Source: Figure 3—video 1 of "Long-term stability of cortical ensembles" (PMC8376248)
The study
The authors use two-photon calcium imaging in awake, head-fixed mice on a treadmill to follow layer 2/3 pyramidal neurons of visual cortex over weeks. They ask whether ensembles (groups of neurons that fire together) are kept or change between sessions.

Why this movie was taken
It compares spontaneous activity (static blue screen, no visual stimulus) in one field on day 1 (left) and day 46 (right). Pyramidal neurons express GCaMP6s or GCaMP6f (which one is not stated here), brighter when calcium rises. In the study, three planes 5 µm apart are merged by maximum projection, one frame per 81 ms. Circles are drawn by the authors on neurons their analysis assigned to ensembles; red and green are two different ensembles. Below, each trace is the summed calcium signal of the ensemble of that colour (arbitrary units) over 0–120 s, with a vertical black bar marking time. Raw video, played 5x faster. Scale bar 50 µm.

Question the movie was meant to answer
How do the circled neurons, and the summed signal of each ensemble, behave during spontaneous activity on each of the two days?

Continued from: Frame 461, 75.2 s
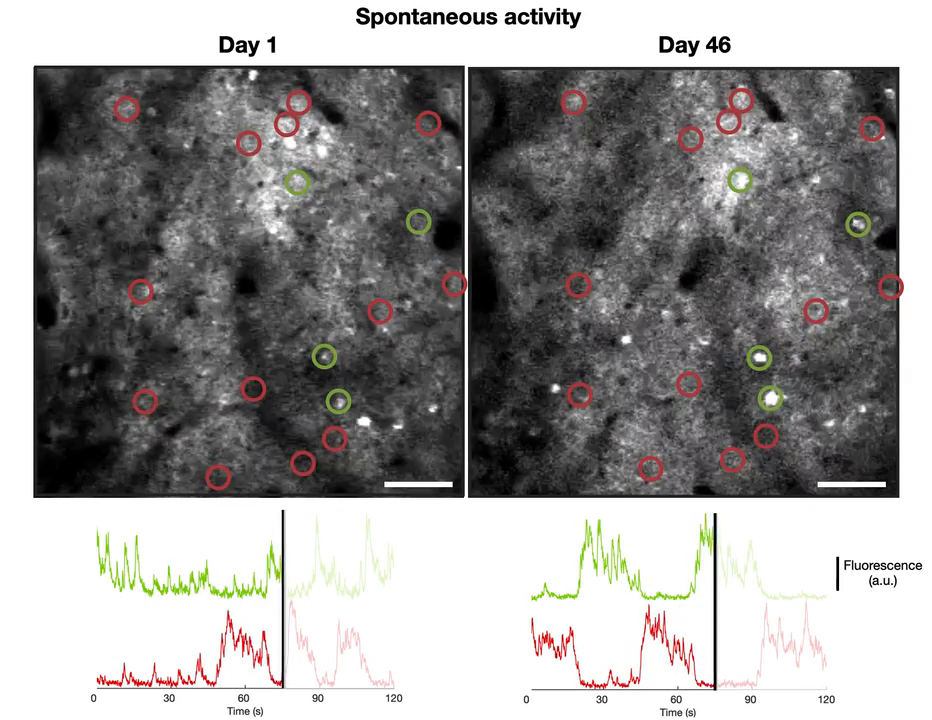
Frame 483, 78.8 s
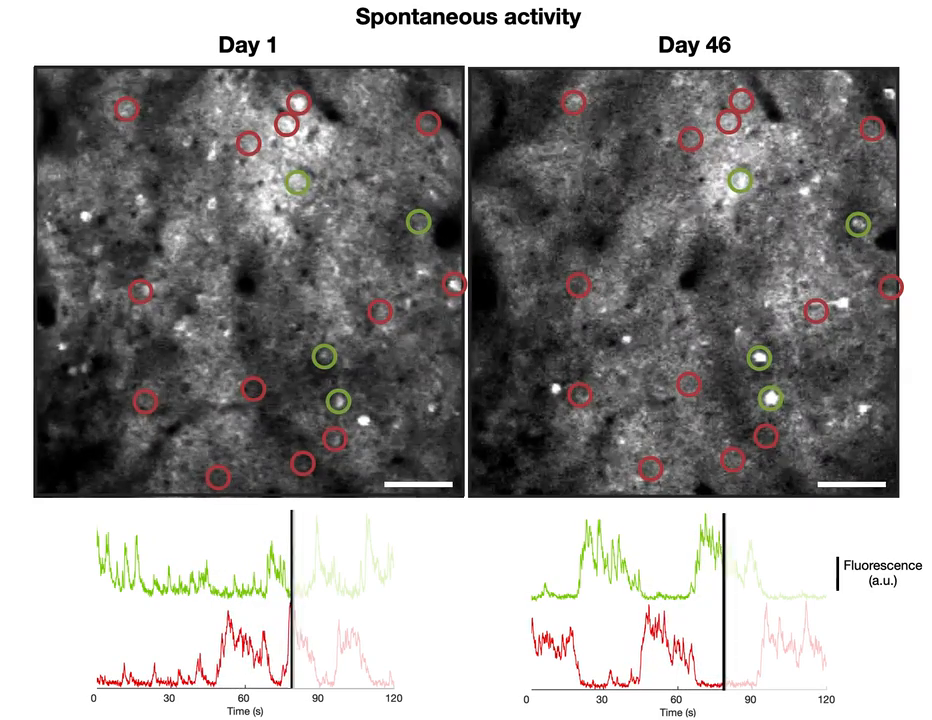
On day 1 the active state swings back to the thirteen-cell ensemble, so the handover reverses here too, after a four-cell bout of only a few seconds. The edge member leads strongly by 77.7 s, after only a faint, passing glow at the left-hand member near 76 s, and the upper pair is bright by 78.8 s. The sum is already near its highest level so far, because it runs about 2 s ahead of the images. The four-cell pair is still visible as this begins and has dimmed by 78.8 s, so the groups briefly overlap, partly through GCaMP decay.

The upper-left, left-hand and right-hand cells and the one below the four-cell pair have not clearly joined yet, so a few members can start an epoch without most of the group, including anchors of the last bout. Uncircled neurons on the left also light up, suggesting wider recruitment or shared drive.

On day 46 the four-cell lower pair stays bright while the vessel-side member fades by 78.8 s, and the thirteen-cell sum remains at baseline. Here one partner's waning does not release the other group.

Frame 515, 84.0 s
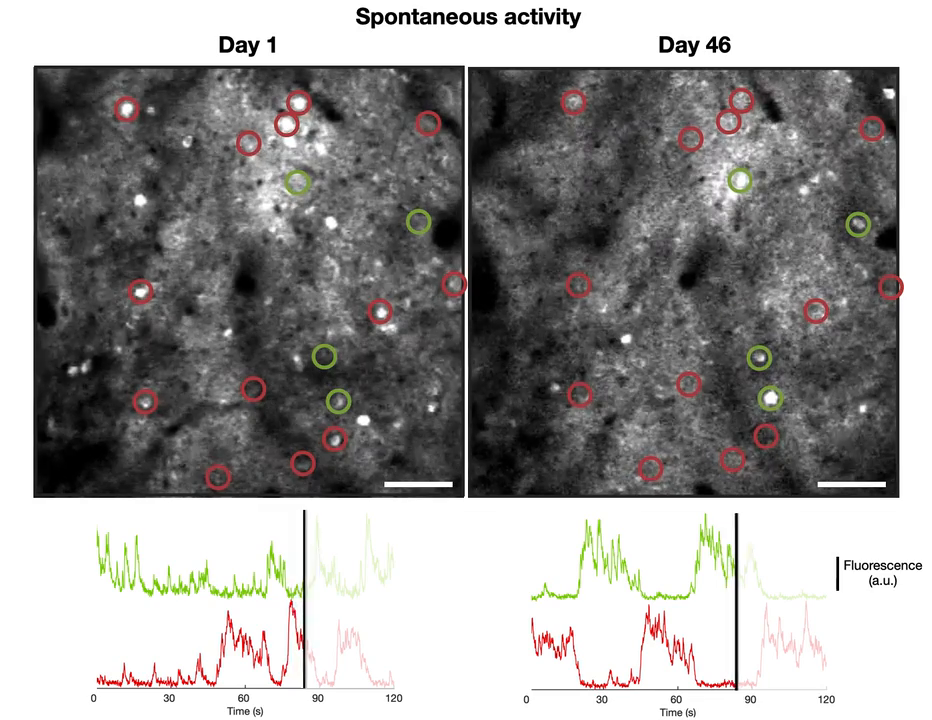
On day 1 the thirteen-cell ensemble widens its active state by recruiting members in succession, then starts to lose strength. The upper-left, left-hand and right-hand neurons light by about 80 s beside the already bright upper pair, and the cell below the four-cell pair strengthens by about 81-82 s, with weaker rises in the lower-left and lowest members. The edge member, the early leader, fades from about 79 s, so the cell that starts an epoch need not sustain it. The sum peaks near 79 s and then falls to roughly half. In the images, which trail by about 2 s, the upper-left and left-hand cells are easing by 84.0 s although they still look bright, and display saturation hides part of that decline. An uncircled neuron lights by 82.2 s, so activity still turns over outside the group.

On day 46 the four-cell ensemble thins: the upper cell of the lower pair weakens while its neighbour stays bright, and two uncircled neurons fade too. Adaptation or waning shared input could explain this. The thirteen-cell sum remains at baseline, so weakening has not yet brought a handover.

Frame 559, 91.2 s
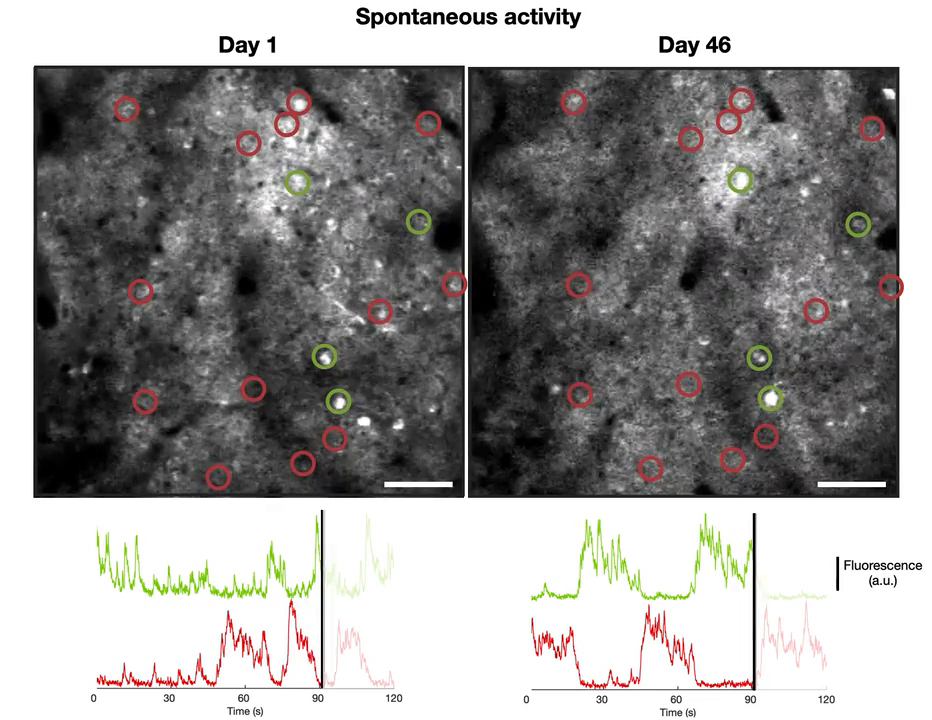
On day 1 the active state passes back to the four-cell ensemble, its second clear takeover in this session. The thirteen-cell group fails cell by cell: the left-hand member weakens by 86.5 s and the upper-left by 87.6 s, the cell below the four-cell pair by about 89 s, and the right-hand cell and upper pair go last, by about 91-92 s. The four-cell sum starts rising at about 87-88 s, before the other sum has finished falling, and peaks near 89 s at its highest so far. Its lower pair follows about 2 s later, lower cell first, which is the usual lag of the images behind the traces. Adaptation in the first group could release the pair from shared inhibition, though changing input fits too.

A thin process, probably a dendrite, also lights up beside the right-hand member.

On day 46 the four-cell sum dips and then rebounds near 90 s, largely without the vessel-side member, while the other group stays silent. The earlier thinning was therefore another pause, not an ending.

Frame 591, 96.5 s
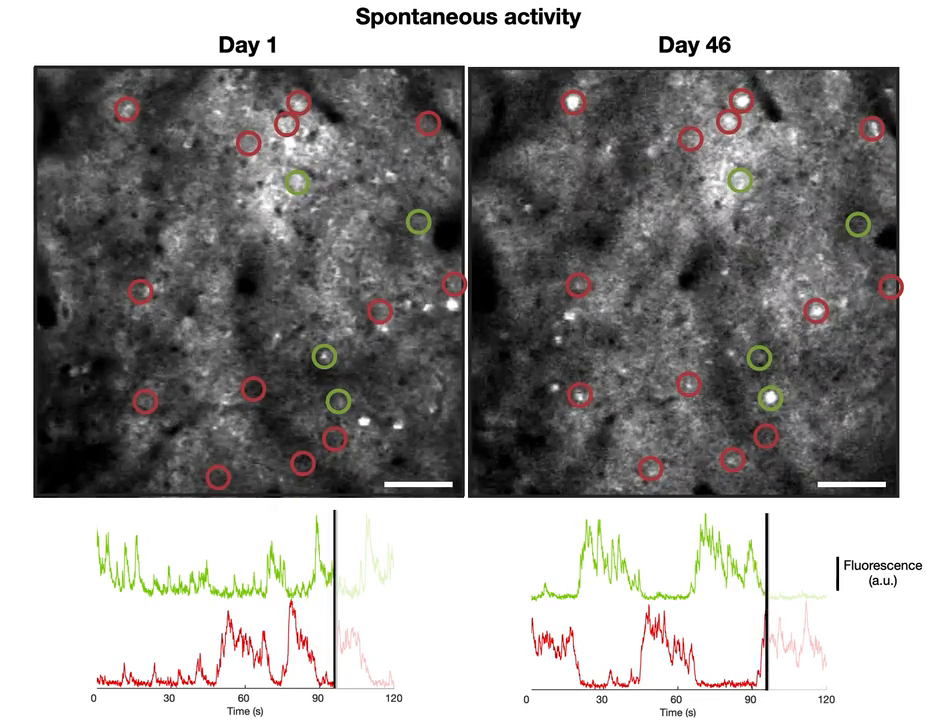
On day 46 the active state passes back to the thirteen-cell ensemble, the fourth clear handover in this session. The four-cell sum falls from its rebound near 90 s to near baseline by 96.5 s. The other sum starts rising at about 93 s and then shoots up, so the groups overlap briefly. The upper pair brightens by about 94.5-95 s, the right-hand member almost with it, and the upper-left and lower-left members are clearly bright by 96.5 s. Recruitment within one or two seconds again fits recurrent excitation, released as the other group wanes, or a shared rising drive. One four-cell neuron stays bright above its low sum, as expected from resting fluorescence, slow decay and the 2 s lag of the images. Uncircled neurons near the left-hand member also light up.

On day 1 the four-cell lower pair fades over several seconds and its sum drops to low fluctuations, but the thirteen-cell ensemble stays near baseline. The end of one bout therefore does not immediately start the other. Uncircled neurons beside the edge member brighten meanwhile, so local activity continues in this gap.

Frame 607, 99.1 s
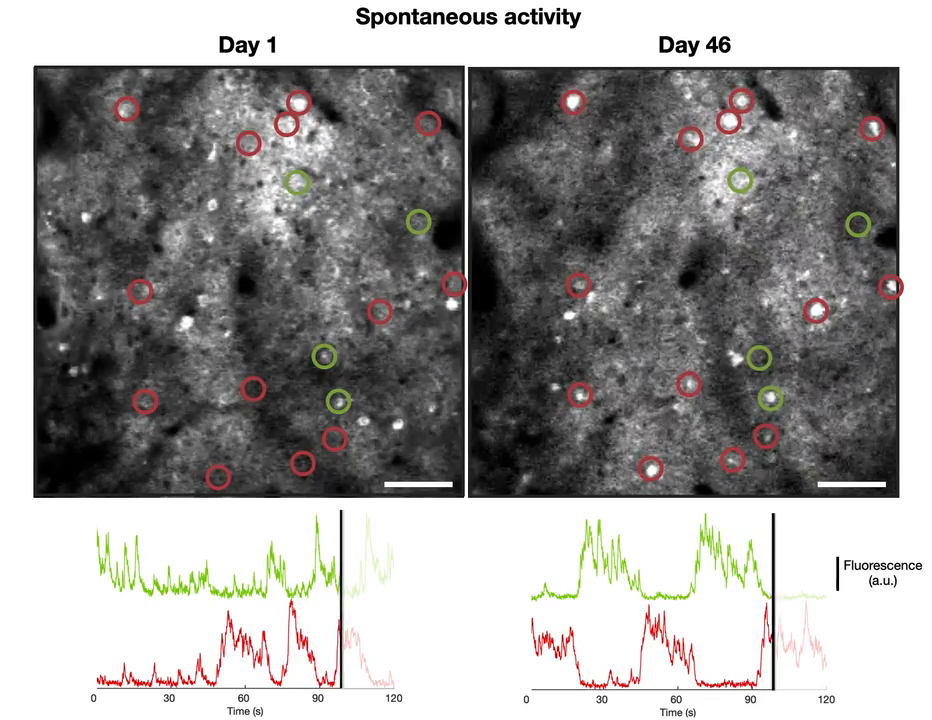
On day 1 the thirteen-cell ensemble reignites after several quiet seconds. Its sum shoots up from about 97 s, yet only the upper cell of the upper pair is clearly bright, from 98.6 s, as expected with images that trail the traces by about 2 s. An uncircled neuron to the left of the central dark gap lights earlier, by 97.8 s, and others follow by 99.1 s, so the event reaches beyond the marked group. A shared rising drive fits, as does recurrent spread through unmarked partners. The lower four-cell pair member also brightens at about 97-98 s, matching a small, brief rise in its sum near 96 s: this short bout ends just before the other group starts, without recruiting its own group.

On day 46 the same ensemble builds its recruitment to a peak. The lowest cell brightens from about 97.3 s and the edge and third upper cells by 99.1 s. Allowing for the lag, these late recruits accompany the peak of the sum rather than its fall, so they probably add to the surge; the four-cell sum stays at baseline.

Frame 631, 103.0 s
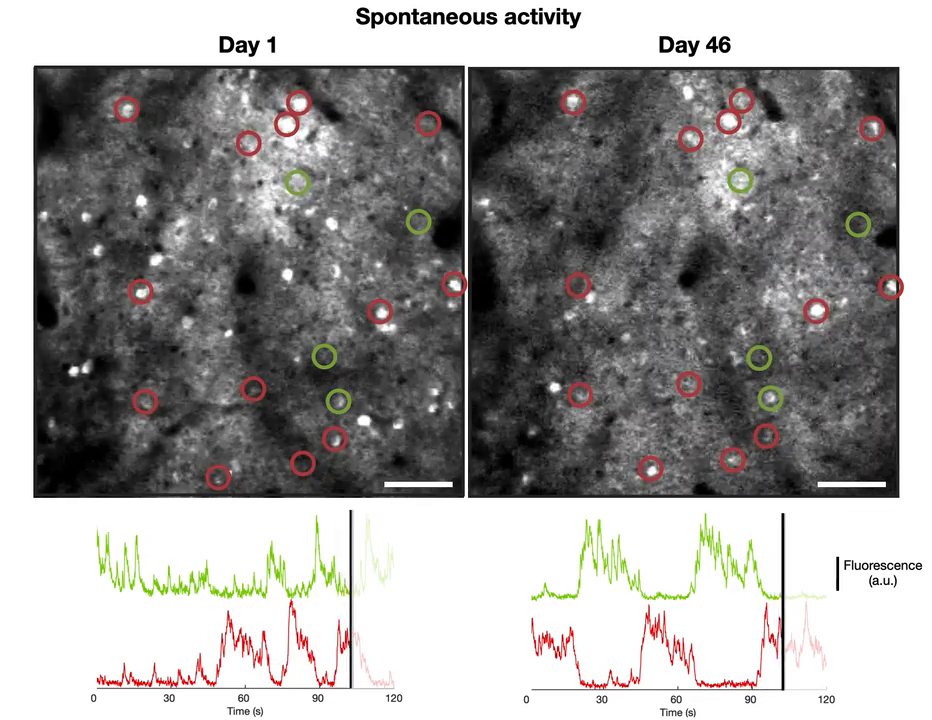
On day 1 the thirteen-cell ensemble turns its abrupt reignition into a broad active state. The upper-left, left-hand and right-hand members light together by 99.7 s, the lower cell of the upper pair strengthens by about 101 s, and the edge member and the cell below the four-cell pair brighten by 103.0 s. The sum has already passed its first peak and fluctuates at an intermediate level, so late recruits probably help offset adaptation in early ones. Uncircled neurons also turn over: the one left of the central dark gap fades while others brighten, fitting recurrent spread through unmarked partners or a shared drive. The four-cell lower member dims without starting its group.

On day 46 the same ensemble continues with fewer members. The left-hand cell dims by about 100.4 s and the lower-left later, yet the sum partly rebounds near 102 s. The right-hand member and lower cell of the upper pair stay bright, and both are active on day 1 too, again serving as shared anchors.

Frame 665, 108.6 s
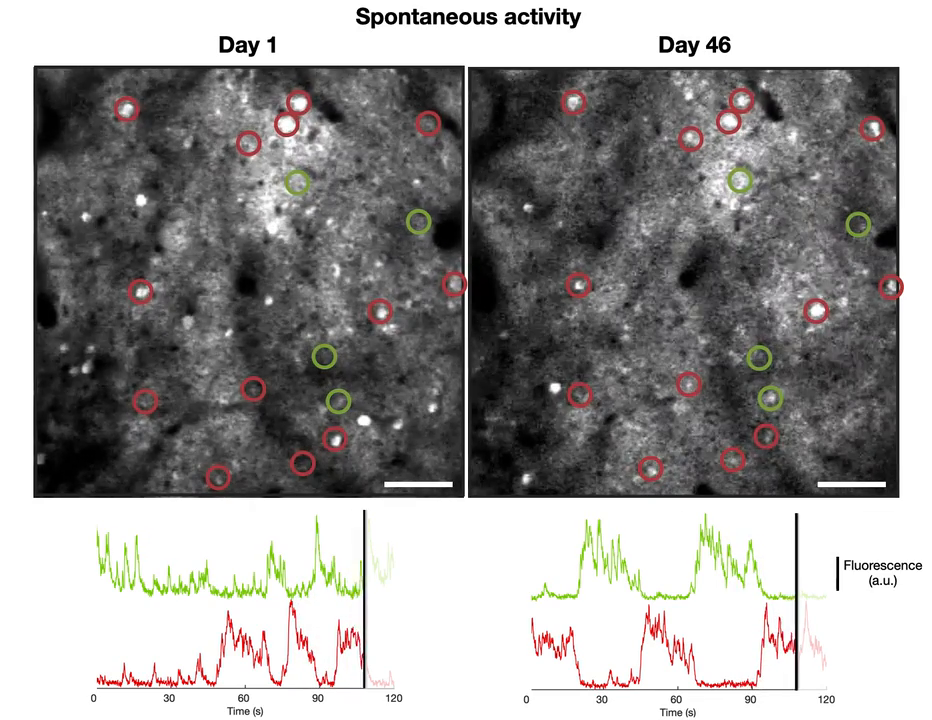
On day 1 the thirteen-cell ensemble begins to lose its active state, probably through adaptation or waning shared drive. Its sum holds at an intermediate level until about 106 s, then falls steeply, while the four-cell sum starts a small rise at about 107 s. The overlap suggests another handover, but the four-cell neurons themselves still look dim. The edge member has faded by 108.6 s, yet the upper-left cell, which strengthened at 105.8 s, and the upper pair remain bright. Images that trail the traces by about 2 s account for most of this mismatch, with slow GCaMP decay adding to it. Several uncircled neurons also fade over the interval, while one in the lower left flashes near 107.6 s, so the change extends beyond the marked cells without silencing the field.

On day 46 the same ensemble keeps going by rotating its members. The upper cell of the upper pair strengthens, the lowest cell fades and briefly recovers, and the left-hand cell rejoins by 108.6 s, while the right-hand member persists as an anchor. The four-cell sum stays at baseline.

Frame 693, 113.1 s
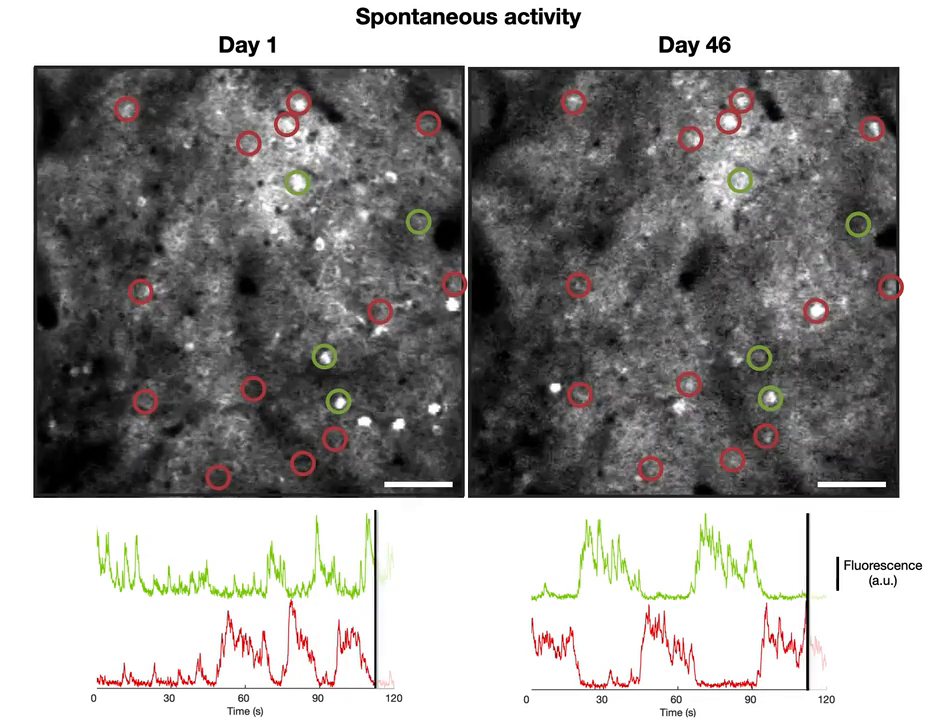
On day 1 the active state passes to the four-cell ensemble for the third time, confirming the handover suspected at 108.6 s and recruiting more of the group. The upper cell of its lower pair lights by 109.4 s, its neighbour by about 111 s, and the member in the dense upper neuropil by 112-113 s; the vessel-side cell stays dim. The sum peaked near 110 s and is already falling, in keeping with its lead of about 2 s over the images. The thirteen-cell sum drops to baseline as the upper-left, left-hand and right-hand members dim first and the upper pair last. Uncircled neurons beside the lower pair and edge member brighten too. Thin processes, probably dendrites, light up near the right-hand member, as in the takeover at 91 s, hinting at recurring unmarked partners. Shared inhibition or changing input could explain the switch.

On day 46 the thirteen-cell sum dips, then climbs steeply at about 111-113 s. So far the images show the dip: the upper-left, left-hand and lower-left members are dim and the lowest cell flares only briefly, while the right-hand member and lower cell of the upper pair stay bright. The anchors thus carry the group through its low point, and the cells behind the new rise are not yet on view. The four-cell sum remains flat.

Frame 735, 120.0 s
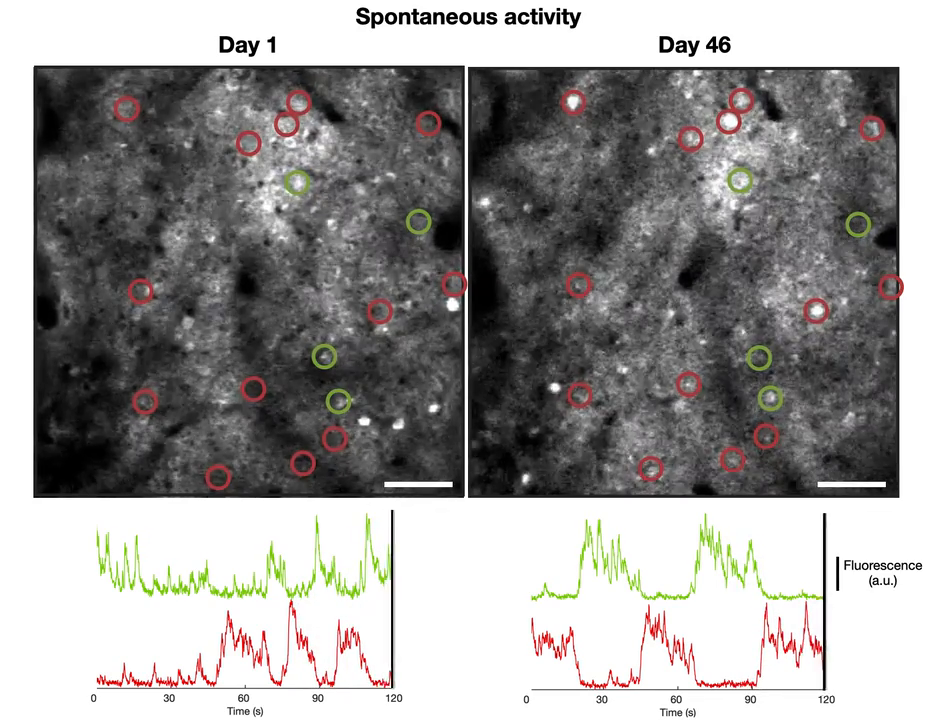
On day 46 the thirteen-cell ensemble recruits broadly, then thins to a core. By about 114-115 s the upper-left, left-hand, lower-left and lowest members join the bright upper pair and right-hand cell. Allowing for the image lag of about 2 s, this recruitment is the surge that the sum showed at 111-113 s. The left-hand and lowest cells dim by about 117.7 s, the lower-left later, and the sum settles at an intermediate level. The upper-left cell, lower cell of the upper pair and right-hand anchor remain bright, perhaps because adaptation or recurrent input differs among members. The four-cell sum stays flat.

On day 1 the four-cell bout wanes as its lower pair fades by about 117.7 s. Its sum partly rebounds at about 118-119 s, but the images end before the cells behind that rebound would appear. The thirteen-cell ensemble stays silent apart from a slight final rise in its sum, so no handover is seen. A few uncircled neurons flash.

Across both sessions, these groups largely alternate, with longer epochs and fewer gaps on day 46. Key members recur, consistent with lasting connectivity, although choosing cells by coactivity partly builds in this pattern.

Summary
In layer 2/3 of this mouse's visual cortex, recurrent excitation, local inhibition and arousal-related input probably shape which pyramidal neurons fire together without a changing stimulus. GCaMP reports this as slow calcium rises that outlast the spikes.

On day 1, the four-cell ensemble fires in bouts until about 18 s. After a mostly quiet interval, the thirteen-cell ensemble holds broad active states at about 50-70, 77-88 and 97-108 s. The four-cell group takes over at about 70-76, 88-92 and 108-115 s. On day 46 the epochs are longer: thirteen-cell activity until about 20 s, four-cell until about 45 s, thirteen-cell until about 66 s, four-cell until about 93 s, then thirteen-cell to the end. These are times on the traces; the images follow about 2 s later throughout.

Within each epoch, members join, pause and drop out at different times, and neighbouring epochs often overlap briefly. Mutual inhibition with adaptation could produce these switches, but so could changing shared input.

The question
On both days the marked neurons tend to fire within the epochs of their own group, and the two sums mostly rise in alternation (correlation between them about -0.5 on day 1 and -0.8 on day 46). Both are low together for about a fifth of day 1 but almost never on day 46. The complete traces at 120.0 s show this best. On day 46, the thirteen-cell group is active at 0.0 and 96.5 s and the four-cell group at 75.2 s, with a handover at 46.8 s. Recruitment is partial and varies between epochs.

The movie answers clearly for these two recordings. It answers only partly whether ensembles persist: this is one field, two sessions and neurons chosen by coactivity, and summed signals can hide individual members.

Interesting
1. Epochs last many seconds, far longer than GCaMP decay, and are longer on day 46. They could follow arousal or running, or arise from competition through inhibition: in mouse visual cortex, photoactivating an ensemble suppresses cells more than 30 µm away (PMC10774145). I am confident of the timing, not the cause. Pupil and running records, plus holographic stimulation of one group while imaging the other, would test this.

2. Membership is kept unequally. The right-hand member and lower cell of the upper pair follow the thirteen-cell sum closely on both days. The left-hand member follows it well on day 1 but only flashes on day 46, and the vessel-side cell barely follows the four-cell sum on day 1 but does so closely on day 46. Recurrent input may be stronger or more stable onto some members. Confidence is moderate, because faint cells and small focus differences affect single-cell signals. Registered single-cell traces from intermediate sessions, then paired recordings or selective silencing, would test it.

3. Two uncircled neurons beside the four-cell lower pair are bright on day 1, and they differ in fate. The farther one flashes at its matching place on day 46 too, mainly during four-cell epochs, so it may be a lasting unmarked partner. The nearer one does not follow the four-cell sum on day 1 and is dim on day 46. The companion movie of evoked activity circles it on both days as part of another stable ensemble, although it is much dimmer there too on day 46. Confidence is low, because depth or expression could explain the dimming. Registered image stacks and intermediate sessions would decide.

